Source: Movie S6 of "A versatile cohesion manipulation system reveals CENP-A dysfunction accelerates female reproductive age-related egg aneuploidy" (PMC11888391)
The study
The authors made knockin mice in which REC8, a meiosis-specific subunit of the cohesin that holds chromosomes together, carries a C-terminal FKBP12(F36V)-mClover3 tag. The small molecule dTAG-13 directs FKBP12(F36V)-tagged proteins to the proteasome. They use these mice to manipulate cohesion in young eggs and follow the chromosomes live.

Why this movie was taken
It is the dTAG-13 condition; a separate movie shows the DMSO control. One living metaphase II-arrested egg, matured in vitro from a REC8-FKBP12(F36V)-mClover3 oocyte, was exposed to dTAG-13 (3 µM in the methods). Single grey panel: H2B-mScarlet, which labels chromatids. REC8 itself is not shown. Confocal time-lapse at 37°C, from z-stacks about 40 µm deep with 1.5 µm spacing; whether frames are projections is not stated. 41 frames; the printed clock runs from 0 to 200 min, about 5 min per frame (methods say 6 min). Time 0 is the start of imaging; the exact delay after drug addition is not given. Scale bar 10 µm.

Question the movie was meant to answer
How do the arrangement and position of the chromatids behave over time in an egg treated with dTAG-13?

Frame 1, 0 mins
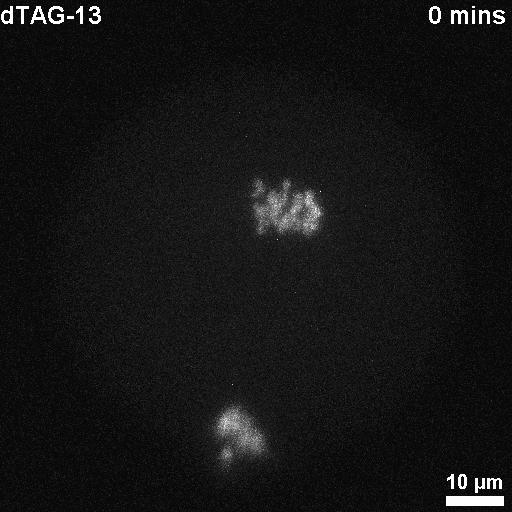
This mouse egg is arrested at metaphase II. Normally its 20 chromosomes, each a pair of sister chromatids, sit at the equator of a bipolar spindle. REC8 cohesin near the centromeres holds the sisters together, resisting the pull of microtubules from opposite poles, and that tension stabilises alignment. Known work shows that cytostatic factor (EMI2) restrains APC/C, keeping separase inactive until fertilisation. dTAG-13 should bypass this control by sending REC8 to the proteasome, which asks what chromatids do when their linkage is lost but the cell cycle has not been told to enter anaphase.

H2B-mScarlet shows the egg's chromosomes still gathered in one group, about 12-13 by 10 µm, with elongated bodies and a few arms projecting from its edges. No two sets have moved apart. The group is broader than a tight plate seen edge-on, but the DMSO-treated control egg's group is just as broad at its time 0, so breadth alone is no sign of REC8 loss; spindle tilt could explain it. Whether sisters are still joined cannot be resolved, and neither REC8 nor the spindle is visible. The separate, blurred chromatin at the egg's margin is most likely in the first polar body, consistent with completed meiosis I; it provides an internal reference outside the egg's spindle.

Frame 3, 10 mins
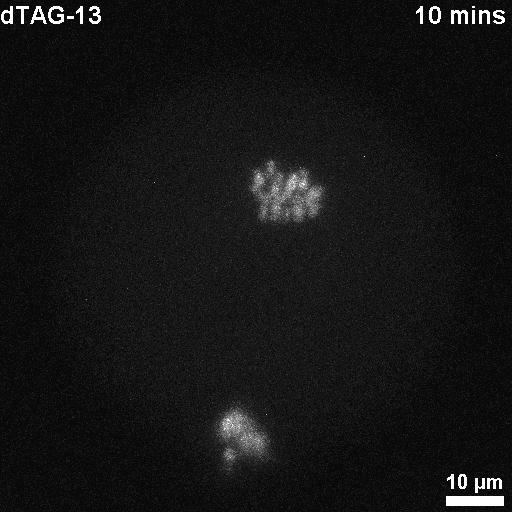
The egg moves its chromosomes as one body while their order within the group changes, with no sign that they are being sorted to two poles. Between 5 and 10 min, the whole group shifts about 2.5 µm away from the polar-body chromatin, which stays put, so stage drift is an unlikely cause. The spindle carrying the chromosomes has probably moved or rolled, perhaps driven by actin or cytoplasmic flow.

The group still spans about 12 by 10 µm, so there is no net spreading. Its individual bodies have changed places, however, and by 10 min gaps open inside it, with compact pieces along both long edges and fainter chromatin between. That could be sister chromatids beginning to part as REC8 is lost, with microtubules drawing on kinetochores that no longer resist each other. A turning spindle, or a different set of chromosomes in focus, could look the same. Two clearly diverging sets would indicate anaphase-like segregation; continued shuffling would instead suggest that unpaired chromatids keep changing attachments.

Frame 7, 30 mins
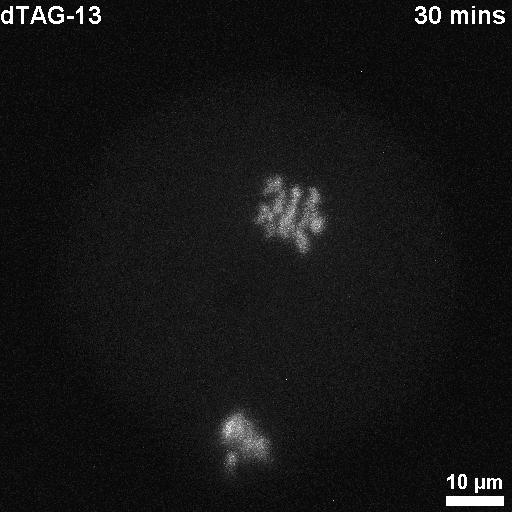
The chromosomes now shuffle at the edges of their group without sorting into two sets, which is unlike anaphase. At 15 min they are still tightly grouped around a few gaps, much as a plate looks when turned partly face-on. By 20 min two small bodies, each about 2 by 3 µm, stand apart on the side away from the polar body; by 30 min they have been drawn back against the group while another body projects on the opposite side. The group has lengthened along that axis from about 11 to 13-14 µm while staying about 12-13 µm wide.

The bodies increasingly lie as parallel rods along the same axis, probably the spindle's, as expected if microtubules pull on kinetochores and the arms trail. REC8 loss may be releasing sisters, but the DMSO control egg spreads just as widely and also pushes bodies to its edge over these minutes, so this loosening is not yet evidence of it. Chromatin still fills the middle, with no cleared zone. The group's centre also moves about 4 µm back toward the polar body, so the earlier shift was not sustained migration; spindle turning could contribute to the new shape.

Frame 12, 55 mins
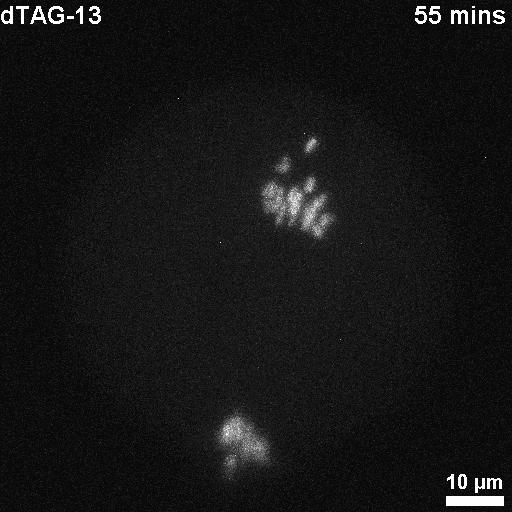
The egg is losing chromosomes from its plate one or two at a time while most stay aligned, unlike the coordinated, two-way split of anaphase. At 35 min a small piece of chromatin detaches on the side away from the polar body. By 40 min it resolves into two bodies, which move apart from about 2-3 to 6 µm by 55 min, the outer one ending about 11 µm from the plate's centre. They could be sisters released by REC8 loss, or two unrelated chromosomes or chromatids that escaped together. Either way, both lie on the same side, probably drawn toward one spindle pole.

By 45 min the remaining group flattens into a band about 14 µm long and 8 µm thick, its rods lying across it. It then tilts, as if the spindle had turned, and loosens to 10-11 µm as a small body stands out at its far edge by 55 min. The body protruding toward the polar body at 30 min is no longer distinct by 35 min. Another separates on the far side at 40 min and a third on the near side at 50 min, and neither can be told from the band 5 min later. Such reversals fit chromosomes that lose and regain attachments, though focus could hide some.

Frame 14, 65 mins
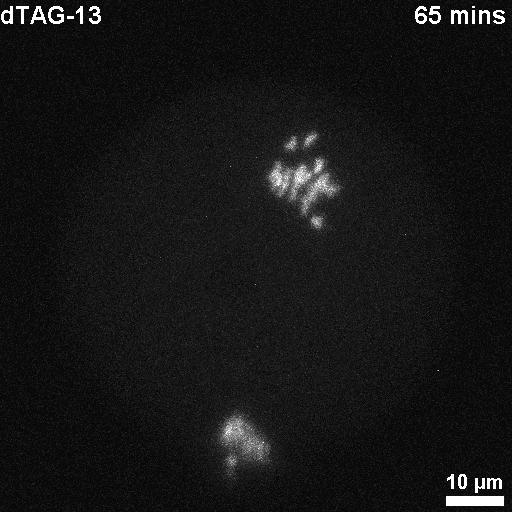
The egg now has stray chromosomes on both sides of its plate, but unequally: two on the far side from the polar body and one on the near side, with most chromatin still between them. Loss of balanced tension fits this better than anaphase, because no middle zone clears.

The two earlier escapees stop diverging. Their spacing falls from about 6 to 3-4 µm, and they end side by side, 7-8 µm from the plate's centre. The inner one keeps roughly its distance from the plate while the outer one closes from about 11 µm. Both have probably been drawn toward the same spindle pole, so their earlier separation was not sisters heading to opposite poles.

The band shifts about 4 µm away from the stationary polar-body chromatin, mostly after 60 min. A compact body at its near edge barely moves and is left behind, possibly because its kinetochore pulls toward the other pole. Spindle movement or a focus change could contribute.

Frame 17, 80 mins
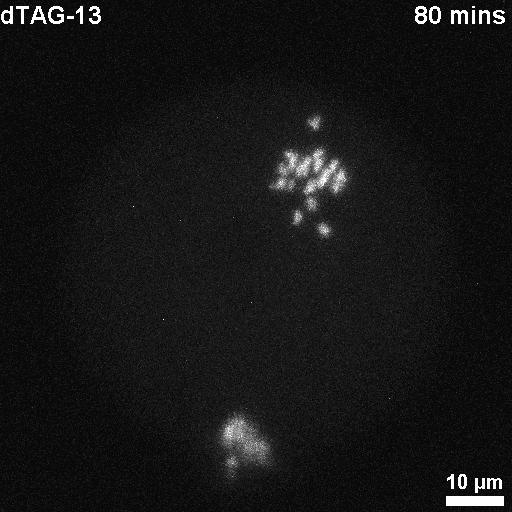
The egg's chromosomes now travel both ways, toward the plate as well as away from it, so this is not one-way anaphase movement. On the far side from the polar body, one of the two strays moves inward and by 80 min appears to have rejoined the plate, having started about 7 µm from its centre. The other ends farther out, at 9 µm. A third body loosens from the same edge at 70 min and is back among the others by 80 min.

On the near side, two more small bodies leave the plate by 75 min and join the earlier stray, which drifts outward 1-2 µm. Bodies still fill the middle.

If REC8 loss has freed sisters, single kinetochores cannot sustain bipolar tension. Aurora kinase probably keeps releasing their attachments, letting pole-directed pulling alternate with motor-driven return to the equator. Yet size does not show that the strays are single chromatids: the DMSO control egg also loses a body about 10 µm from its plate at 70-80 min, and it is as large as these. What differs so far is the number of strays. Identities across 5-min gaps are tentative.

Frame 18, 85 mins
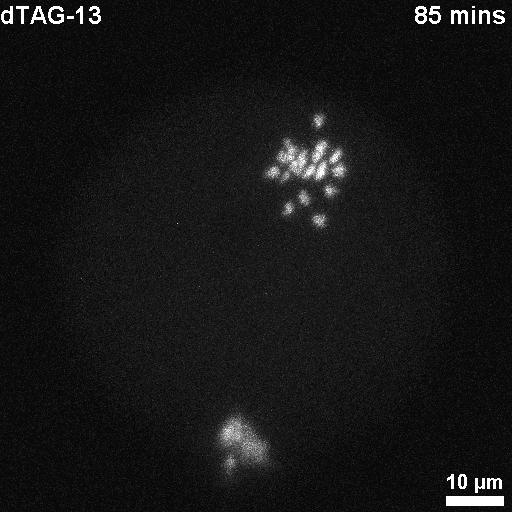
The egg's plate keeps shedding chromatin, but now mainly toward the polar-body side, where a fourth small body leaves the plate's lateral edge while only one stray remains on the far side. This four-to-one imbalance, around a middle still full of chromosomes, argues further against anaphase, which would send equal sets both ways.

Inside the plate, elongated bodies 5-6 µm long give way to shorter ones with clear gaps between them. These may be sisters coming apart as REC8 is lost, but only about 15 bodies can be told apart, fewer than the 20 chromosomes of the egg, so no doubling is shown; rotation or overlap of neighbours could produce the same change.

The plate and its near-side strays move together about 1.5-2 µm away from the stationary polar-body chromatin, so they probably ride on one shifting spindle. The innermost of these strays also draws roughly 1 µm farther from the plate. The far stray barely follows, so the plate closes on it from about 9 to 8 µm; this probably reflects plate movement more than the stray's own return.

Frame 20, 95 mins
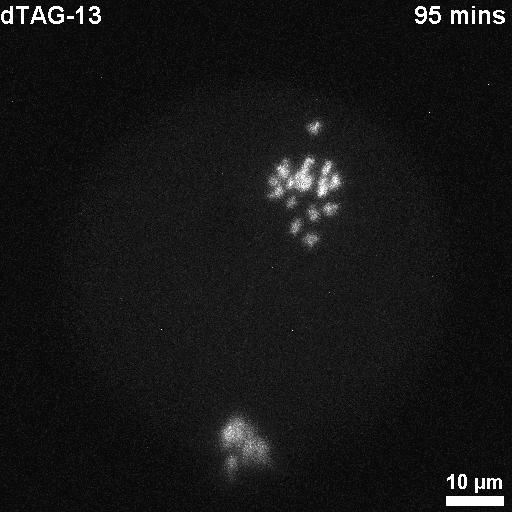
The egg keeps shedding chromatin toward the polar-body side. A small body from the plate's near edge stands clear by 90 min, making the imbalance five to one. This is not a one-way process: at 90 min another body projects from the far edge toward the lone stray, but by 95 min it is back against the plate, as expected if unpaired kinetochores lose and regain attachments.

The plate and its near-side strays move about 3 µm back toward the stationary polar body, mostly after 90 min. The strays almost keep their formation, strengthening the idea that one spindle carries them all. The far stray follows only 1-1.5 µm, so its gap from the plate's centre reopens from about 8 to 10 µm. Its earlier approach was therefore mainly plate movement.

The plate stays about 12 µm wide but breaks into a central clump and two flanks. The gaps run along the probable spindle axis, whereas anaphase would clear a zone across it; loosening or spindle rotation could explain them.

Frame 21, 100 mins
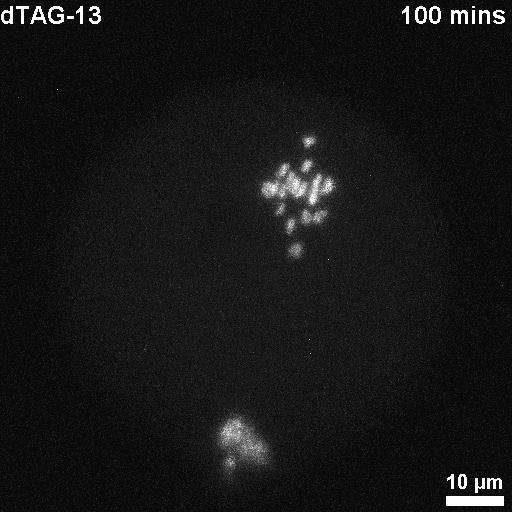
The egg's lone far-side stray gains a partner: the rod that projected from the plate's central clump at 95 min is now a separate body 4-5 µm from the plate's centre. It hardly moves while the plate shifts about 2 µm toward the polar body, so it is left behind rather than pulled out. The original far stray moves 2.6 µm the same way as the plate and slightly gains on it, from about 10 to 9 µm. The split is now five to two, still with chromosomes filling the middle.

The near-side strays no longer travel as a unit, which limits the earlier idea that one moving spindle explains their motion. The outermost moves about 3 µm, sideways and toward the polar body, ending near 10 µm from the plate's centre, while its inner neighbour lags and falls from about 8 to 6 µm. Such independent motion fits bodies with separate, changing attachments.

The gap beside one flank of the plate partly closes. On the other, a 5 µm rod lies along the probable spindle axis, either a still-joined sister pair or two chromatids end to end.

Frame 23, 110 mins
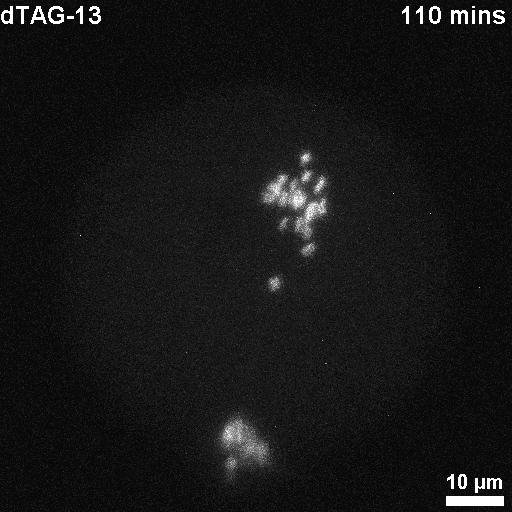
The egg's scattered bodies are dispersing further, each on its own course, and the outermost near-side stray is the clearest case. It travels about 6-7 µm toward the polar body and sideways, about 5 µm of it after 105 min, ending about 15 µm from the plate's centre. Depolymerising microtubules can pull a chromatid this fast, about 1 µm/min, so it has probably been drawn to a pole, or past it if it has detached.

The 5 µm rod in the plate's flank appears to resolve into two bodies by 105 min. Their centres lie 4-5 µm apart along the probable spindle axis at 110 min, the outer one now clear on the far side. This is the best candidate yet for sisters parting, though neighbouring chromosomes could mimic it.

Meanwhile, the outermost far stray closes from about 9 to 7 µm, and some near-side bodies merge with the plate's edge while another moves outward. Inward and outward moves thus continue together, and chromosomes still fill the middle, so these frames do not show alignment being lost for good.

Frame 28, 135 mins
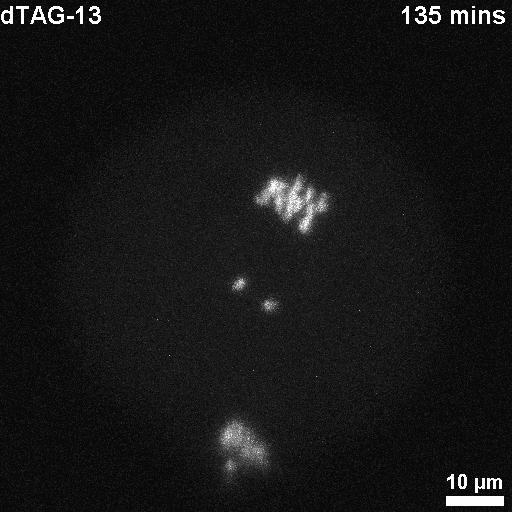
The egg rebuilds its plate: most strays return to the equator while two travel far toward the polar body. On the far side, two bodies rejoin by 115-120 min, and the last closes on the plate after 125 min and merges by 135 min. Near-side fragments rejoin by 120 min. A tilted band remains, about 13 µm long, with parallel rods lying across it. In other eggs with partly degraded REC8, about 62% of misaligned chromatids likewise returned to the equator within 3 h (PMC9858517), so regathering does not require that sisters stay joined. It does make the apparent parting of sisters at 110 min weaker evidence of separation.

The longer rods, over 5 µm, could be sister pairs still joined and pulled from both poles, suggesting residual cohesion. Single chromatids could also be held at the equator by motors or by attachments to both poles.

The second near-side stray travels about 12 µm to join the outer one. From 120 min the two stay 6-7 µm apart while turning about each other, ending 17-18 µm from the plate's centre. They have probably passed the pole and may be drifting in the cytoplasm.

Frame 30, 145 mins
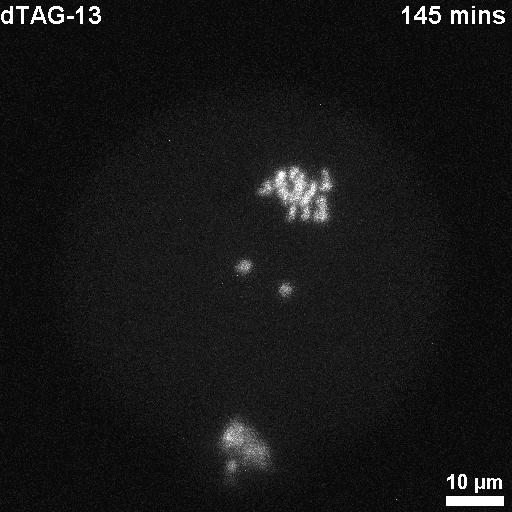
The egg's rebuilt plate is loosening again, so the realignment at 135 min was another swing in a back-and-forth process. At 140 min the flank that held a long rod has split, with bodies about 6 µm apart along the probable spindle axis. By 145 min this gap has narrowed. Three short rods, mostly about 3 µm long, now line the polar-body edge, and the group has thickened from about 8 to 10 µm while staying about 13 µm wide.

Short bodies replacing long rods weakens the case for residual cohesion. They fit single chromatids pulled unequally toward either pole, though rearranged overlaps or spindle turning could mimic this. The middle remains full, so anaphase is still unlikely.

The two distant strays reverse, moving 3-4 µm toward the plate while it moves only 1.5 µm away from the polar body. Their spacing widens from 6.5 to about 8 µm. Cytoplasmic flow or new microtubule contacts could carry them, so they may not be permanently lost.

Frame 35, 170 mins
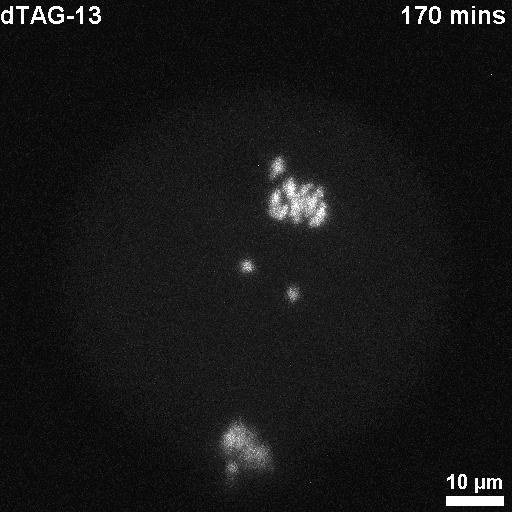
The egg pulls most chromosomes back into a plate, then lets one go again, so alignment still recurs without lasting. By 150 min the short rods on the polar-body edge are no longer separate, and parallel rods lie across a tilted band. The main group narrows from about 13 to 10 µm by 170 min, with its middle still full. Some rods are again 4-5 µm long, so rod length does not settle whether sisters remain joined.

One flank stays unstable. By 165 min a body about 2.5 by 4 µm stands at its far-side edge, probably drawn poleward, and by 170 min a gap opens mainly because the plate shifts about 1 µm toward the polar body.

The two distant strays travel together another 3 µm toward the plate until 155 min, then retreat 2-3 µm without rejoining. Their initial parallel drift favours shared flow or carriage by one structure over independent kinetochore pulling, and 145 min was not the start of sustained recovery.

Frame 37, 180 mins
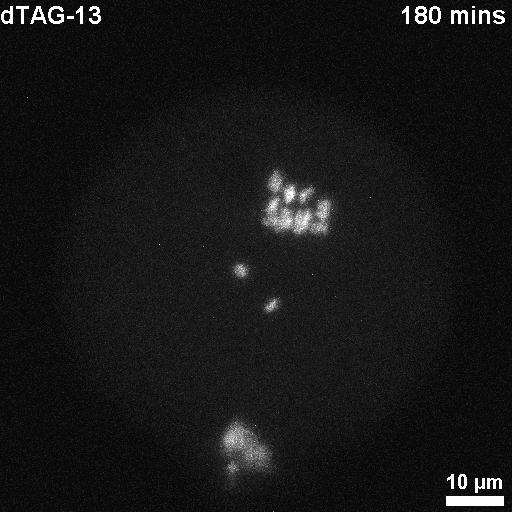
The egg's plate is loosening toward the far side again, and for the first time a gap opens partly across the probable spindle axis. By 175 min a short rod leaves the far edge of the plate. By 180 min a more central body has separated beside it, and with the body shed earlier they form a loose row of three.

This is still a poor match for anaphase. The bodies left one at a time, the larger share of chromatin stays in the band, and bodies on both flanks bridge the gap. Nor do the sides keep diverging: after 175 min the new rod moves about 2.5 µm toward the polar body and the group as a whole only about 1 µm, so the rod is already closing on the band, while the central body hardly moves. Most pieces are now only 2-3 µm long, which fits unpaired chromatids held by unequal, changing pulls, although spindle rotation could also uncover gaps.

The outer distant stray drifts about 4 µm, mostly sideways, and its partner about 1 µm. Neither clearly approaches the plate, so cytoplasmic flow is more likely than sustained kinetochore pulling.

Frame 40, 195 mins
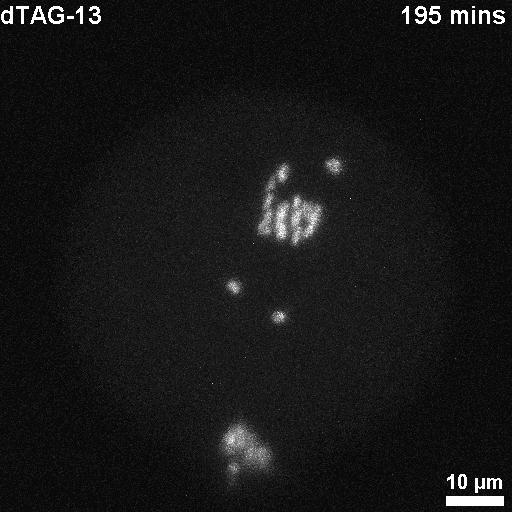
The egg closes the gap that had opened across its spindle axis while a different chromosome escapes, so the loose row at 180 min was another passing excursion and not the start of anaphase. Two central bodies draw back into the plate by 190 min. Meanwhile a small body leaves one flank, and its distance from the plate's centre grows from about 4-5 to 12 µm, mostly by its own movement. It is probably being pulled to the far pole by a kinetochore without an opposing partner.

On the opposite flank, the far-side body still stands clear at 190 min, but by 195 min thin chromatin links it to the plate in a curved line about 11 µm long. This could be a stretched arm, residual linkage, or chromatids lined up end to end. The remaining chromosomes again form parallel rods, often about 6 µm long, so pairing stays unresolved.

The distant strays drift 2-3 µm toward the polar body, mostly after 190 min, when the plate shifts the same way, suggesting shared flow or spindle movement.

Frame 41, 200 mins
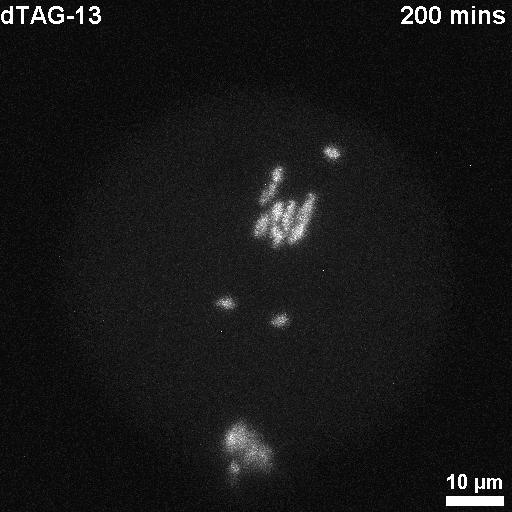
The egg ends the movie without completing anaphase: most chromosomes still lie in a loose band, with strays beyond both sides. The far-side chromatid that escaped by 195 min moves out another 2 µm, to about 14 µm from the plate's centre, probably drawn to or past the pole.

On the opposite flank, the curved chromatin line breaks into a rod 6-7 µm long and a shorter one left in the plate, with a narrow gap between them. The line was therefore probably chromatids end to end, making a persistent residual linkage less likely, though a link could have snapped. The remaining rods lean over together, as if the spindle had turned, and the longest, about 9 µm, may be two chromatids in line.

One distant stray moves about 3 µm toward the polar body while its partner barely shifts, so shared flow cannot explain all their motion. REC8 loss probably leaves chromatids exchanging attachments under sustained metaphase arrest, although neither REC8 nor attachments are visible here.

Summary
In a metaphase II egg, cohesin joins sister chromatids so that opposing microtubule pulls create tension and hold them at the spindle equator; anaphase normally waits until separase cuts cohesin after fertilisation. dTAG-13 should remove REC8 without that signal. H2B-mScarlet shows one group of chromosomes at 0 min, loose but no broader than in the DMSO egg. Bodies shuffle at its edge from 20 min, two escape from 35 min, and strays lie on both sides by 65 min. Most bodies are off the plate at 95-100 min (five on one side, one or two on the other), moving outward, returning or stalling independently. Most rejoin a band by 135 min, but two remain far out on the polar-body side, so the total spread keeps growing and is widest at 200 min. The band loosens and re-forms repeatedly (140-145, 150-170, 175-180, 190 min), and another body escapes by 195 min. At 200 min a band of parallel rods persists with strays on both sides. Unpaired chromatids probably keep losing and regaining attachments on a spindle still in metaphase. The spindle, REC8 and kinetochores are not visible, so this mechanism is inferred.

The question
The movie answers this partly. Chromatids do not hold a stable plate: they leave singly or in small numbers, move in both directions, and often return. They never resolve into two equal, diverging sets, and the middle never stays cleared. Scatter at 65 and 100 min, the rebuilt band at 135 min, loosening at 145 min, and band plus strays at 200 min show this best. The DMSO egg (Movie S5) is not static: one or two bodies stray up to about 10 µm between 65 and 105 min. They all rejoin, and its plate then stays compact to 200 min. What sets the dTAG-13 egg apart is therefore the number of strays, their distance and their failure to all come back, which fits REC8 loss. The movie does not show whether any sister pair separated: its stray bodies are as large as those in the DMSO egg, no more than about 16 bodies can be told apart at once, identities are lost between 5-min frames, and focus or spindle rotation could mimic gaps. One egg cannot show how typical it is.

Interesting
1. Most scattered bodies regather by 135 min. In eggs with partly degraded REC8, about 62% of misaligned chromatids returned to the equator within 3 h, fewer when actin was disrupted (PMC9858517). Chromatids without partners may be helped by chromokinesins, actin or attachment of one kinetochore to both poles, or some pairs may remain joined. The regathering is fairly certain, its cause here uncertain. Test: image kinetochores and spindle with REC8-mClover3, and inhibit chromokinesins or Aurora B/C.

2. Two strays reach 17-18 µm from the plate's centre on the polar-body side; one comes back to about 13 µm at 155-165 min, but neither rejoins. In a second dTAG-13 egg (Movie S11), strays also settle 15-18 µm out for hours. They may be held at a pole, or just beyond it without useful microtubule contact; such chromatids could be lost or form micronuclei. Their persistence is clear, the reason a guess. Test: label microtubules and poles, then activate the egg and follow them.

3. Scatter is lopsided, about five to one toward the polar-body side at 95 min. The two spindle poles could differ in pulling strength, or chance and limited depth could explain it. Confidence is low: in the second dTAG-13 egg one distant stray lay on each side. Test: count strays per pole in full 3D across many eggs, with poles marked.

